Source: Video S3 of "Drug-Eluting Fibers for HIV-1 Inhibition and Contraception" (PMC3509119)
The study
The authors make electrospun polymer fibre meshes for vaginal drug delivery, and test candidate non-hormonal agents, including glycerol monolaurate (GML, a glycerol ester of lauric acid), for effects on human sperm in vitro.

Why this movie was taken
It belongs to a set of four comparing sperm in PBS, 0.4% nonoxynol-9, 0.5% GML and 0.05% GML. Here 10 µL of 0.5% (wt/vol) GML was added to 10 µL of human swim-out sperm (a fraction enriched for motile sperm by swimming out of semen into medium). A coverslip was added and its edges sealed with nail polish to prevent streaming. The caption says the clip shows the sample after 5 minutes of imaging. Single greyscale panel, 696 by 520 pixels, 100 frames; no fluorescent marker or label. The methods describe phase contrast; the caption gives 100x magnification, the methods 200x at 37°C for motility assays. No scale bar or clock is printed; frame interval is not stated. The paper does not identify the non-sperm objects in the field.

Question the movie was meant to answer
How, if at all, do the sperm move at this time after being mixed with 0.5% GML?

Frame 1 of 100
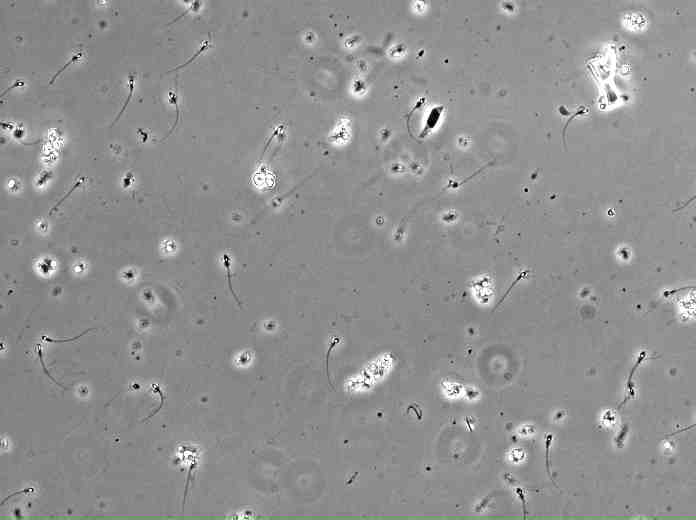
These are human sperm, selected for motility by swim-out, about five minutes into imaging with glycerol monolaurate (GML). Each cell has a compact head carrying the DNA and acrosome, a midpiece packed with mitochondria, and a long flagellum. In a healthy sperm, dynein motors use ATP to slide the flagellum's microtubule doublets, and bends travelling toward the tail tip push the cell forward. That beat depends on an intact plasma membrane, which holds in ATP and controls calcium, pH and ion balance. GML is amphiphilic and can insert into lipid bilayers, so the experiment asks whether it stops the beat. Equal-volume mixing puts the nominal concentration near 0.25%.

Some two dozen sperm still have a recognisable head and attached tail, so GML has not broken them up wholesale, although this view cannot show whether their membranes leak. Most flagella are straight or hold one shallow curve rather than a clear travelling wave, which would fit quiet tails, but a single frame cannot separate a stopped tail from one caught mid-beat. Several sperm touch bright granular clumps, possibly undispersed GML or cell debris; the paper does not identify them. Contact could tether cells, so later frames must test both swimming and tail beating in free sperm.

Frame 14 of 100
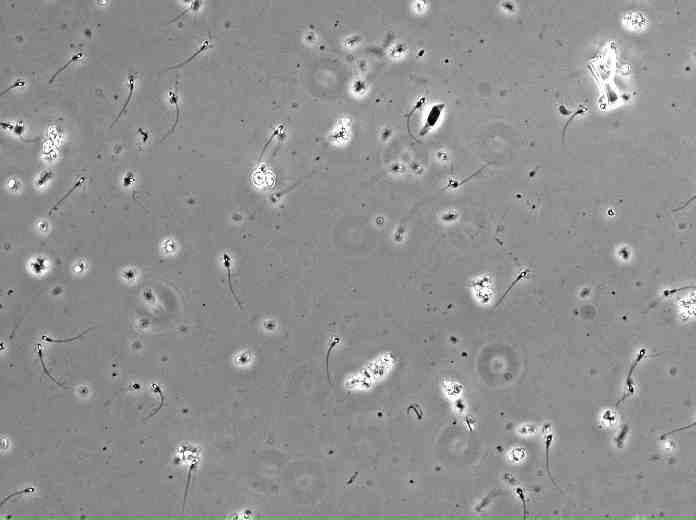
The sperm neither swim nor show a propagated flagellar beat over this interval, which strengthens the earlier reading of quiet tails. Head after head keeps its place, and each in-focus tail keeps nearly the same curve, with only slight shifts at some tips that fit passive motion. A beating human flagellum cycles many times a second, so even widely spaced frames should catch it in differing shapes.

The medium remains fluid and is streaming gently: loose granules across the whole field drift the same way by about two sperm-head lengths, and a clump's darker partner swings around it. A shared direction means residual flow under the coverslip rather than thermal jostling, which would scatter them. Gelling or bulk trapping is therefore an unlikely cause. Sperm well clear of any clump are just as still, so tethering to clumps cannot explain it either. The flow passes most heads without carrying them off, so they are probably stuck to the glass, but a stuck live sperm often still whips its tail.

Probably the dynein motors are no longer driving coordinated sliding, perhaps because GML made the membrane leaky and ATP or ion balance was lost. The movie cannot identify that step, or say whether these cells are dead.

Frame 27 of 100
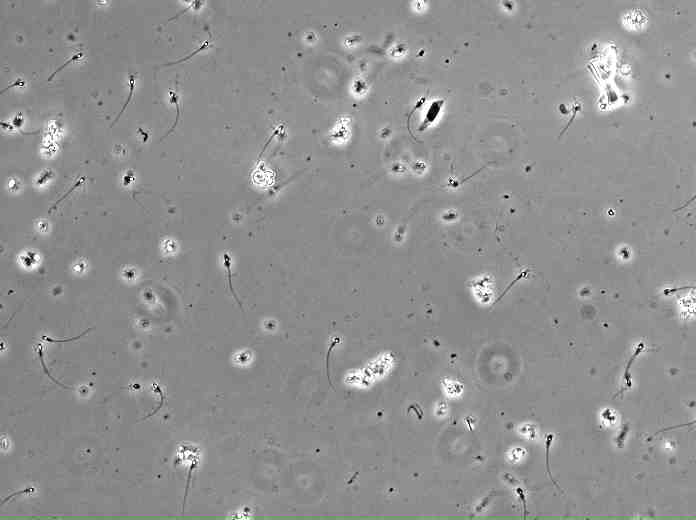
The sperm remain without a beat: no flagellum carries a bend from midpiece to tip, and most heads hold their places. Two exceptions move slowly, and both look carried. Two sperm joined in a chain slide together by well under a head length, keeping their tail curves, while a nearby-unconnected spindle-shaped body and a large clump creep the same way. The sperm beside the large crystalline-looking mass pivots: its head swings round and shifts, and its tail, curved at the start of this interval, loses that curve until it looks nearly straight.

The timing points to the fluid. The loose granules' common drift changes direction during this interval, losing its component along one axis, and the chain's creep and the pivot quicken as it does. A bent tail turning about its own length would look straight when seen edge-on, so rolling is the likeliest reading, though weak residual dynein activity is not excluded.

The tails' shapes offer a weak clue about how they stopped. In demembranated sea urchin sperm, sudden ATP removal can lock dynein onto the microtubules and freeze the beat as sharp "rigor" waves. Here most tails rest nearly straight or in one shallow arc, which looks more like a beat that ran down than one frozen mid-stroke. That is a guess, since the stopping itself came before this clip.

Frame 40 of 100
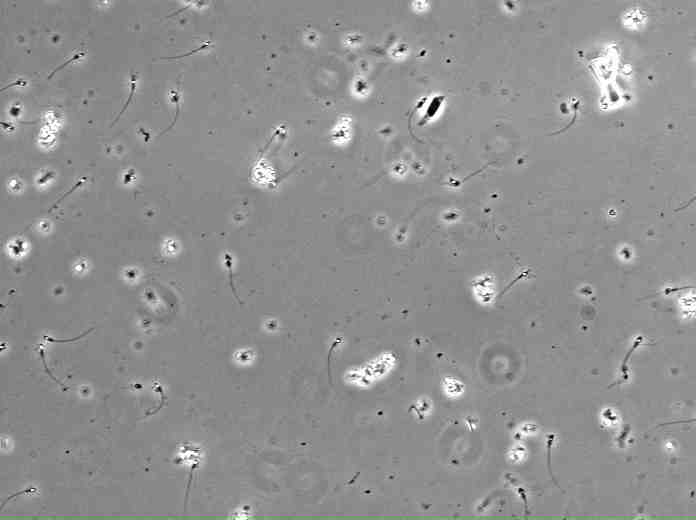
The sperm still do not swim, and the fluid is what moves things. Loose granules keep streaming in one direction, a larger clump near several sperm drifts about one and a half head lengths, and a small clump drifts into a bent fragment and stays against it. Most heads hold their places in that current, so they are probably stuck to the glass. This makes missing forward travel weaker evidence on its own, so the quiet tails carry the argument. The chained pair is the exception: it slides on by most of a head length, leading head first. No wave passes along the tail that stays in view, and a clump far across the field and a spindle-shaped body creep the same way, so the pair is probably drifting rather than swimming.

The sperm beside the crystalline-looking mass goes on turning. From nearly straight, its tail bows out to the side opposite its original curve, about as strongly as before, and stays there while the head swings to a new heading. A rigid, curved tail rolling half a turn about its long axis would show exactly this sequence: curved, straight, then mirror-curved. No bend runs from midpiece to tip and the tail does not whip back, so this is not a normal beat. Being rolled by the changing current is the likeliest cause, though weak residual dynein activity cannot be excluded.

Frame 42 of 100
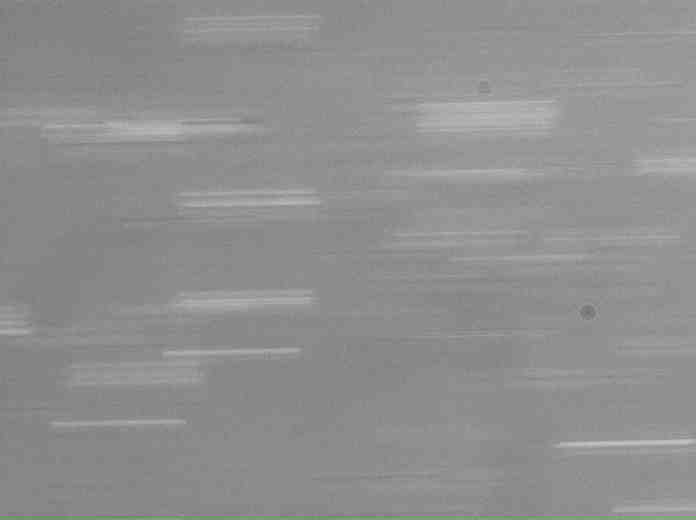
The sperm show no readable change of behaviour here, because the whole sample is being carried sideways, almost certainly by the operator moving the stage to another field. Nearly everything smears into parallel streaks of similar length, and no sperm head or tail stays sharp in its place. Swimming sperm would scatter in different directions and speeds, and a burst of flow would leave glass-bound sperm behind and move objects at different depths unequally. Two round spots that stay sharp are probably dirt in the optics, which fits a moving slide under a fixed camera.

Flagellar beating cannot be judged during this sweep, and the sperm with the newly curved tail can no longer be followed, so whether it had residual dynein activity stays open. If the stage settles elsewhere, different sperm will test whether GML has quieted the wider population or only the cells in the first field.

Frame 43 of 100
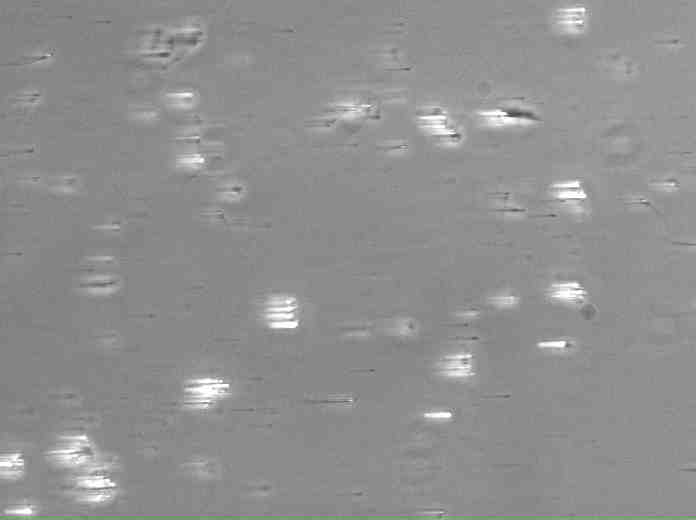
The sperm are still being carried with the whole slide, but the sweep is slowing and a different part of the sample is coming into view. Several bright clumps from the previous frame have crossed much of the field while keeping their spacing, which supports a stage move over flow or active migration. Their streaks are now far shorter, and many small dark bodies reappear as short dashes: some are probably sperm heads, a few with part of the tail attached, and others may be loose granules.

These bodies smear in the same direction as the clumps, with no obvious independent tracks. That is only weak evidence against swimming, because even a fast sperm would travel little during one brief exposure compared with this stage motion. Most tails are too blurred to show a beat.

The new area again mixes sperm with abundant granular clumps, so the clumps are not peculiar to the first field. Whether these sperm are also quiet must wait until the stage settles.

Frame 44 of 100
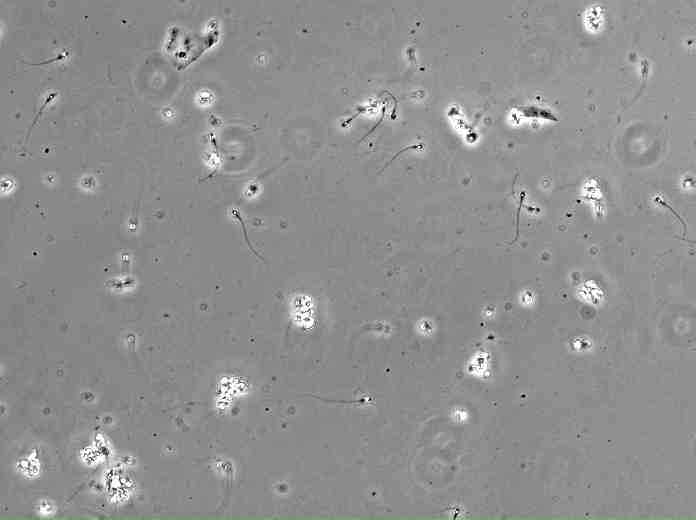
The sperm have come to rest with the slide, and a second population can now be tested. A dozen or more cells show a recognisable head with some tail, so here too GML has not broken the sperm up wholesale. Most in-focus flagella are straight or hold one shallow arc, as in the first field, including on several sperm lying free of any clump. That suggests the quieting is not local, but one sharp frame cannot yet show that these tails have stopped.

At one clump, several sperm meet and one flagellum is hooked sharply, which may be a tail bent by contact or a damaged neck. Other sperm are out of focus, so they lie at a different depth. If they also stay still, sticking to one glass surface becomes a weaker explanation.

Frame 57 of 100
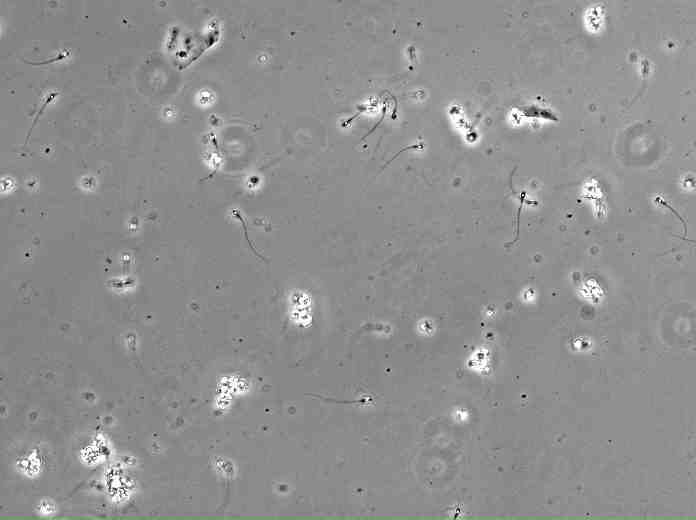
The sperm in this second field are immotile too, so the quieting is not peculiar to the first area. Most recognisable heads hold their place, and the in-focus flagella keep their straight or shallow-arc shapes with no travelling bend. The sharply hooked flagellum at the clump stays hooked, as expected of a bent or trapped tail rather than one caught mid-stroke. Two bodies do move: a sperm lying across another to make a forked pair, and a rounded body with a faint tail, each creep by up to about one head length. They go the same way as a nearby large clump, so they are probably loose and carried.

Small granules meanwhile stream past in one shared direction, as in the first field, so the medium is still fluid and gently flowing. Several out-of-focus sperm stay put with their faint tails similarly curved. Sticking to one glass surface therefore cannot account for all the stillness, although some could be held at the other surface.

Because swim-out selected for motile cells, such widespread quiet probably reflects exposure to GML, with loss of flagellar power or control. In the PBS movie, prepared the same way, many sperm swim and some held in place bend their tails, so handling alone does not explain it. Stillness alone does not establish death.

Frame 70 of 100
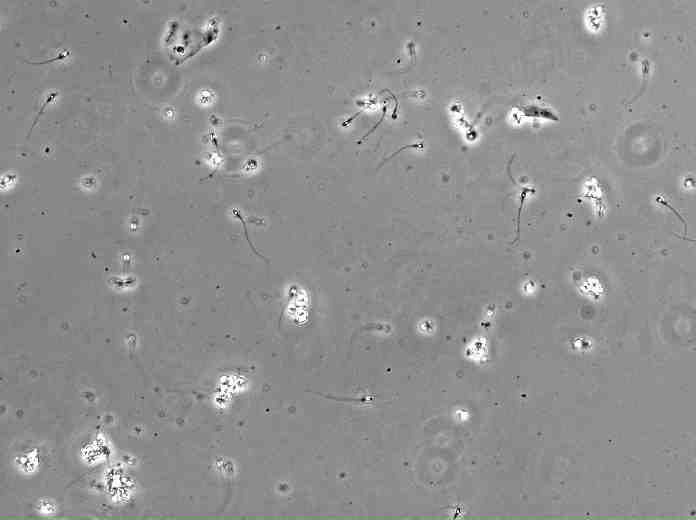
The sperm in this second field stay without a beat, and what moves looks carried. Most heads keep their places and the in-focus tails hold their curves. One member of the forked pair is the exception: it slides bodily by about a head length, crossing from one side of its partner's head to the other and bringing its curved tail along, while the partner stays close to where it was. No bend travels down either flagellum.

The rounded body with a faint, out-of-focus tail, perhaps a sperm head bound to a granule, creeps farther, about two head lengths, and changes contrast as if tilting. A large clump moves the same way, and the central clump creeps and turns with a faint tail-like line at its edge. All quicken early in this interval, when the granules' common drift also swings toward that direction. An actively beating sperm usually shakes attached debris rapidly back and forth, whereas these glide smoothly together. A change in the residual current is therefore the likelier cause, and the tails probably generate little or no force even where their load can move.

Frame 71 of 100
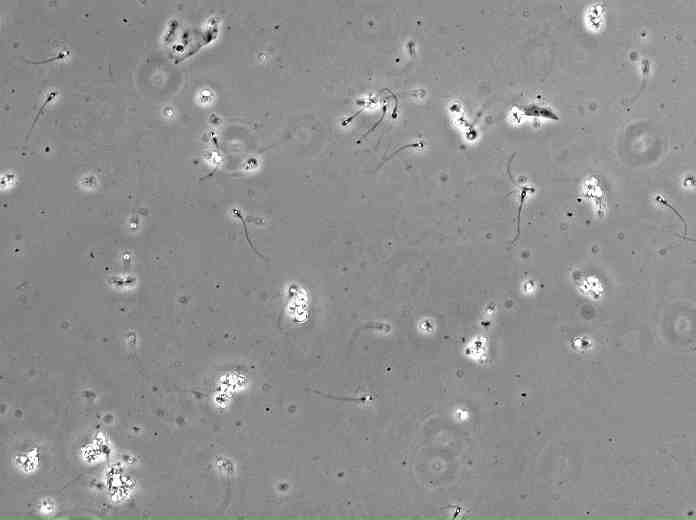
The sperm remain immotile, with no resolvable change in any cell across these neighbouring frames. The heads keep their places relative to one another, and the free sperm below the hooked cluster keeps its shallow tail arc, as do both members of the forked pair. The whole field, sperm and clumps alike, shifts by the same tiny amount in one direction and softens slightly, which points to a nudge of the slide rather than flagellar movement. The short line visible beside the forked pair's heads is therefore not evidence of a twitch.

This close comparison adds one check. Tails seen only at widely spaced moments could, in principle, be caught at the same phase of a regular beat, but different sperm would be unlikely to match at both long and short spacings. The tails are therefore probably quiet, although the unknown frame interval leaves very brief or tiny movements untested.

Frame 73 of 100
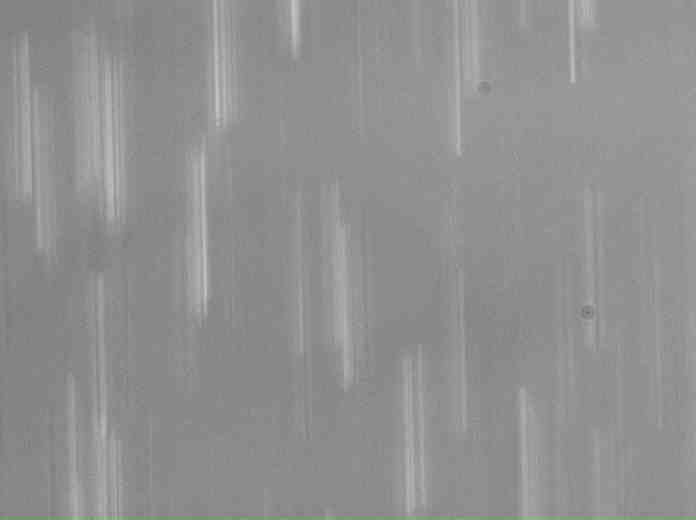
The sperm show no behaviour that can be read here, because the whole slide is being moved again, this time at right angles to the first sweep. Heads, granules and clumps, in focus and out, first smear by a similar short length with their arrangement intact, then stretch into long parallel streaks. Two small round spots stay sharp, as dirt in the optics would. Tails lying across the motion vanish first, while the lower tail of the forked pair, lying along it, briefly stays visible, so this loss is motion blur rather than flagella starting to beat.

The second field's sperm therefore leave view with no propagated beat seen in any of them. Two quiet fields make a patchy effect of GML less likely, but a few dozen cells cannot exclude a small motile minority, perhaps cells with more resistant membranes. A third area would test that once the stage settles.

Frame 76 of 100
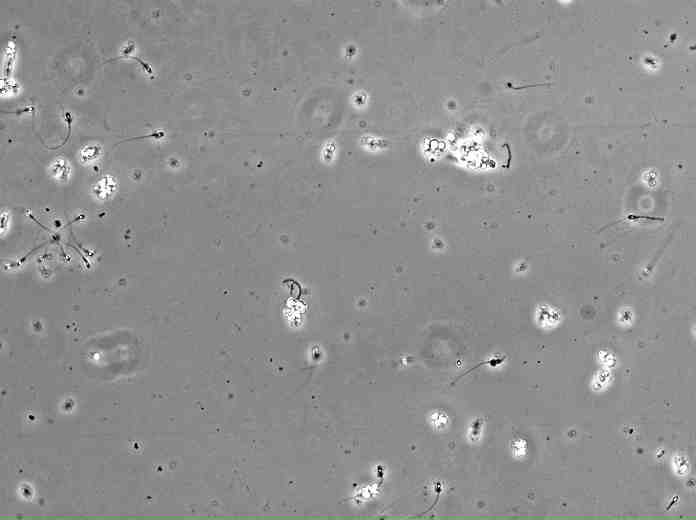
A third group of sperm has come to rest with the slide, and it looks much like the first two. More than a dozen cells keep a recognisable head with some tail, and several lying free of the bright clumps hold a straight or shallow-arc flagellum; one is bent more deeply, into a J. This fits the same quiet state across the sample, but one sharp frame cannot yet show that these tails have stopped.

The most useful new cells are about five sperm in a star, with most heads apparently outward and tails meeting near dark granules. They may be stuck tail to tail or to shared debris. Live agglutinated sperm usually shake such a group vigorously, so its stillness or trembling will be a good test of residual dynein force.

A looped filament on one clump and a short bracket-shaped one beside the largest may be coiled or broken tails, though they could be debris. Coiling can follow osmotic swelling or damage, so these shapes alone do not implicate GML.

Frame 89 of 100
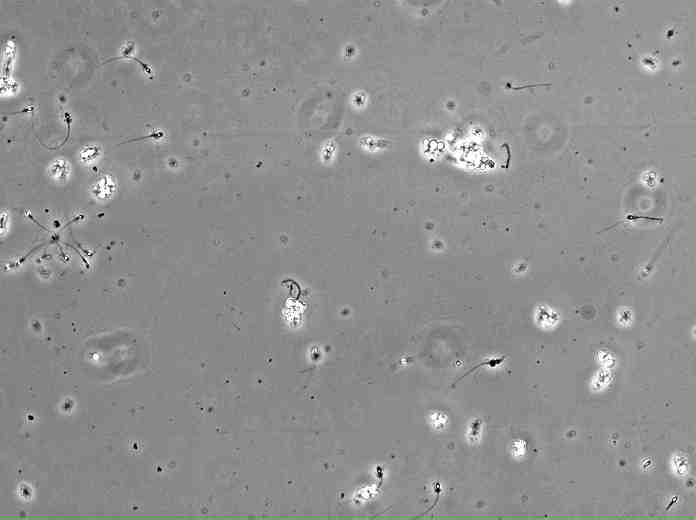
The sperm in this third field are immotile too, and the star-shaped group gives the result I was waiting for. Its heads and tails keep almost the same arrangement throughout, with no writhing or visible tremor, so its members show no sign of pulling against one another. The group could be stuck to the glass, but its tails also hold their curves. Among separate cells, the J-shaped tail stays a J and the shallow arcs persist, with at most slight shifts or fading at the tips.

Small granules stream past meanwhile, nearly all in one direction: one beside the looped clump drifts about a head length, and others, including an elongated granule near the field's edge, go about twice as far. The fluid is still free to move objects, while the flagella produce no resolvable beat. Here the current holds nearly the same direction.

Three quiet fields make a widespread loss of motility under GML likely. Membrane leakage that starves or deregulates dynein remains a plausible guess, since this contrast reports neither membrane integrity nor ATP.

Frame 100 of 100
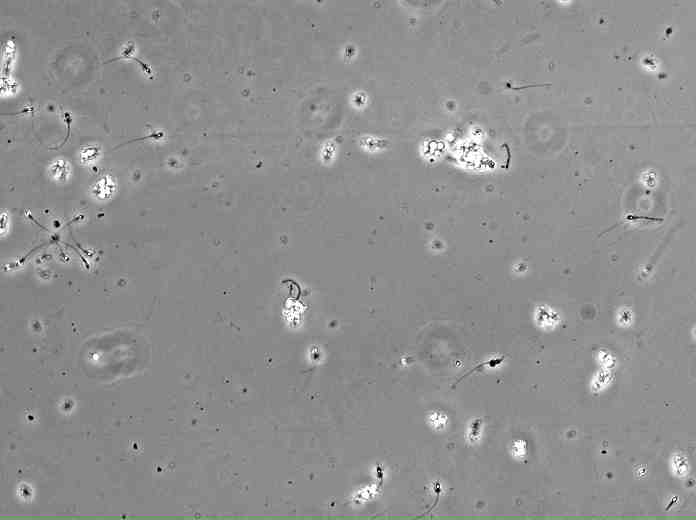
The sperm stay immotile to the end of the clip: no cell travels and no flagellum carries a bend. The star-shaped group keeps its arrangement, the J-shaped tail keeps the part that remains visible, and one free sperm's tail shifts only slightly near its tip.

The loose granules keep their common drift. One beside the looped clump, one near a far corner and a pair near another edge all move about one to two head lengths in nearly the same direction, while an elongated granule turns as it is carried along. Weak residual flow carries them, since random thermal motion would scatter them. In-focus and out-of-focus sperm do not follow, so many are probably held to one glass surface or the other, yet their free tails do not beat.

The answer is therefore no visible swimming or beating in three fields. In the companion movies, PBS-treated sperm swim, so handling alone is not the cause, and sperm in 0.05% GML are also immotile, so a tenfold lower dose is enough. This clip cannot show when arrest occurred, whether it is reversible or whether the membranes failed.

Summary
A sperm swims when dynein motors, fuelled by ATP, slide the flagellum's microtubule doublets and send bends toward the tail tip. The plasma membrane supports this by controlling ions and pH and retaining ATP. GML is amphiphilic and alters plasma-membrane order in human T cells (PMC4960522), so it could disturb that membrane, but this movie does not report membrane state.

The clip starts about five minutes into imaging; its frame interval is unknown, so times are frame numbers. In the first field (frames 1-41), sperm keep recognisable heads and tails but do not swim or propagate bends. One sperm beside a crystalline-looking mass slowly turns over: its tail goes from curved, through nearly straight, to curved the opposite way. A chained pair creeps about one and a half head lengths. A stage move (42-43) brings a second field (44-71), where the tails are also quiet, although one of a forked pair and a rounded body with a faint tail creep along with clumps. Another move (72-75) leads to a third field (76-100), where a star-shaped group and the free sperm keep nearly the same shapes. Loose granules stream in one shared direction in each field, so the medium stays fluid, with a weak residual flow despite the sealed coverslip.

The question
At this time after mixing with 0.5% GML (nominally about 0.25% final), the sperm show no visible swimming or propagated flagellar beating. The few cells that move glide or turn slowly, speed up when the granules' drift changes direction, and move with nearby clumps, so they are probably carried. The movie answers the question clearly for the cells seen: frames 1-41, 44-71 and 76-100 show three quiet fields, while 42-43 and 72-75 are stage moves and cannot be scored. Sticking to glass could prevent travel, but would not usually silence all free tails. A rare motile cell or tiny movements could be missed.

The companion movies strengthen the cause. Many sperm in PBS swim, and some held in place still bend their tails, so handling alone does not stop them. Sperm in 0.05% GML are also immotile, with loss of motility reported as complete in under five minutes, and so are those in nonoxynol-9. GML exposure is therefore the likely cause, but this clip shows neither when arrest began nor whether it is reversible or lethal.

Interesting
1. Most tails rest straight or in one shallow arc. This could mean the beat ran down rather than locking in rigor mid-stroke. The stillness is near certain, the interpretation a guess. Film from the moment of mixing, measure ATP and membrane leakage, then demembranate cells and add MgATP: renewed beating would show that the axoneme still works.

2. The tail beside the crystalline-looking mass reverses its curve (mostly frames 17-36) while the head swings round. I am confident of the reversal and fairly confident that it is passive: a rigid, curved tail rolling half a turn would look curved, straight, then mirror-curved, and the turn comes as the granules' drift changes direction. Weak dynein activity remains possible. High-speed imaging with and without a dynein inhibitor such as ciliobrevin D, at controlled flow, could separate these.

3. The bright clumps may be GML that did not stay dissolved. In other work GML visibly precipitated in saline above 0.2 mg/mL (PMC12668138), and the nominal dose here is about 2.5 mg/mL; such clumps are not evident in the PBS movie. This is likely but unproven, and it would mean that the dissolved dose is below the nominal one. Image the same GML mixture without sperm.

4. About five sperm form a star with tails apparently meeting (frames 76-100). They could be stuck to debris or agglutinated, perhaps by antisperm antibodies already present or by GML-altered surfaces. The grouping is clear, the cause unknown. Count groups before and after GML against PBS, and use an immunobead test for antibodies.

